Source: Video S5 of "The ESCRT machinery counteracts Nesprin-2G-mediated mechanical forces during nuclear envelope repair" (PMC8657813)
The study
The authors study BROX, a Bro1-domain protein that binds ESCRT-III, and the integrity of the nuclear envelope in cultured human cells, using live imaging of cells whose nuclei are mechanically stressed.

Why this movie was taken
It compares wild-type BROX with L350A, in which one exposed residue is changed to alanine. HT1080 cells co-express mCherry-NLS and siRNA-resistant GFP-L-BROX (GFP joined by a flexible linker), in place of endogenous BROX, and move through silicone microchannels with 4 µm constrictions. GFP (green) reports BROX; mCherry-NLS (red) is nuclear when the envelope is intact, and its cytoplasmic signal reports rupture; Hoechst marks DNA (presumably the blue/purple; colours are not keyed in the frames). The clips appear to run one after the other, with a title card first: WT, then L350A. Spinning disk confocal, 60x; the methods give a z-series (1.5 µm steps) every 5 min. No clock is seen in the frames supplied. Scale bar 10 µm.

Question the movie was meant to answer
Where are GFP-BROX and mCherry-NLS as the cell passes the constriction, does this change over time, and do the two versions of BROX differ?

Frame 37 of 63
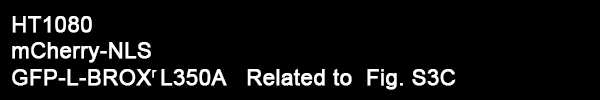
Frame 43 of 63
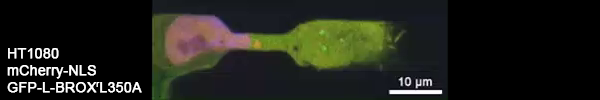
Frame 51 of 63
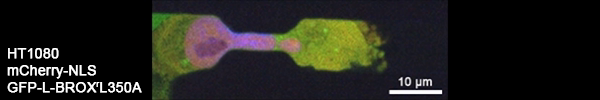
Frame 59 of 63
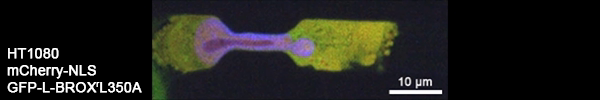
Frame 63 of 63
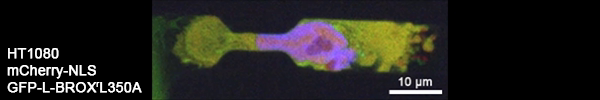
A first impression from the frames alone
Nucleus repeatedly loses and regains mCherry-NLS instead of recovering once. Seen: the bulge is mCherry-rich at 51 and Hoechst-dominant by 52, then partly regains and loses mCherry several more times up to 61, with no lasting GFP focus. The wild-type nucleus refills in one steady rise from 31 to 36. Inference: the envelope opens briefly, closes enough for import to raise internal pressure, and opens again at a weak seal, like a relaxation oscillator. Prolonged squeezing alone could do the same, because this nucleus stays in the channel much longer than the wild-type one.

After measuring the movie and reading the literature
Squeezed nuclei can leak and refill repeatedly
In 2 of 9 filmed cells squeezing through a narrow gap, both with mutant BROX, a bubble at the front of the nucleus filled with a nuclear marker and emptied several times, and one cell with normal BROX did this once more after its first leak, so the behaviour is not shown to be caused by the mutation.

What counts against the finding comes first. The wild-type cell of this movie, said to refill in one steady rise, also leaks again while in the gap: a red bleb at its tip at frame 28 is gone at 29 (tip ratio 1.35 to 1.00). Its steady rise follows as the nucleus clears the gap. After rupture and in the gap, wild type relapsed in 1 of 4 intervals, L350A in five or six of about 17, and C408S in six of about 27. With one cell each, these do not show a difference, and the tests that could separate BROX from time in the gap cannot be run on these films.

The L350A sighting itself is real. Bulge red over adjacent cytoplasm runs 1.54, 1.10, 1.43, 1.13, 1.02, 1.34, 1.08, 1.40, 1.20, 1.40, 1.22, 1.44 from frame 51 to 62. In 6 of 6 drops the nuclear body also loses red and the adjacent cytoplasm gains it; body Hoechst does not change in step. Protein is therefore leaving and returning. Bulge Hoechst brightens as red leaves, but shrinkage is only weakly supported. Rear cytoplasm does not follow, and forward-cytoplasm green changes in step for no reason I can give.

The same happens in one C408S cell of Video S2, with six falls, cytoplasm rising at 6 of 6. Thus 2 of 9 constriction clips show several cycles and a third, wild type, one relapse. S2 wild type shows weak dips. The five S3 clips were followed only by whole-nucleus ratio, which would miss a small bleb; two have dips that I did not verify.

Seen, then, is repeated leak and re-accumulation. Untested are rising import pressure, a weak seal, full closure between leaks, and any role of BROX. L350A body red never clearly exceeds forward cytoplasm, which allows a hole that never closes. Slow fill and fast fall is visible only in C408S; in L350A the cycle is too close to the inferred 5-min interval.

The paper's text, as far as I read, does not mention cycling. Fig. S3C stops at 20 min and Fig. 3F averages cells. Fig. S1A, however, plots a siBROX nucleus that recovers, falls and recovers. Repetitive rupture with local chromatin condensation is known in lamin-deficient cells (PMC4962089), and repeated rupture through one bleb is published (PMC13761373). What is left is a new setting for a known behaviour, and a caution: one recovery time can mix slow resealing with repeated leakage, so nuclei should be matched for time in the gap.

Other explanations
1) Prolonged squeezing is sufficient, BROX not needed (about 0.5; compatible with the above). For: after rupture and in the gap, WT S5 re-leaks in 1 of 4 intervals, L350A in five to six of about 17, C408S in six of about 27. Against: S2 WT shows only weak dips. One WT relapse cannot measure a rate.
2) Poor BROX recruitment weakens the seal (about 0.35 as contributor). For: both multi-cycle cells carry BROX mutants; a siBROX trace in Fig. S1A relapses. Against: WT relapses; the S3 siBROX clip shows no train of cycles; time in gap is confounded.
3) A hole that never closes, with import outrunning leak or contraction pumping protein (about 0.3). For: L350A body red never clearly exceeds forward cytoplasm. Against pure transfer from body to bulge: they rise together.
4) Focus or display artefact (under 0.05): opposed nuclear and cytoplasmic changes and steady body Hoechst argue against it; no z-sums.

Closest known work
PMC4962089 (opened, passages read), nearest: repetitive ruptures in LMNA-deficient cells by mCherry-NLS/H2B ratio, slower recovery in repeat-rupturing nuclei, local chromatin condensation during rupture, slower recovery after CHMP4B knockdown. Different: lamin loss, no constriction shown in the passages read, no BROX.
PMC13761373 (opened, passages read): multiple ruptures through one persistent nuclear bleb, NLS-GFP at 5-min steps; HT1080 included in the study. Different: no constriction, no repair mutant.
PMC5896979 (opened, one passage): detects rupture and reseal in constrictions; whether it reports trains of ruptures not established.
PMC4833568 (Denais 2016): not available; repeated ruptures in constrictions is from memory, an untested lead.
Left as new: only the setting, a tip bleb cycling inside a 4 µm gap in two BROX-mutant cells.

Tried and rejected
Focus or exposure flicker: rejected. Repeated frames: none inside the S5 clips. A period for L350A: not given, 13 turning points of 15 is near the frame limit. 'WT refills in one steady rise': true from frame 29 onward, false for 25-29. Deflation from bulge area: not established. WT mask failed at frames 19-20; not used. C408S fall at 204 is partly a mCherry-poor nucleolus entering the bleb; body also falls, 0.97 to 0.90 to 0.74 by 205.

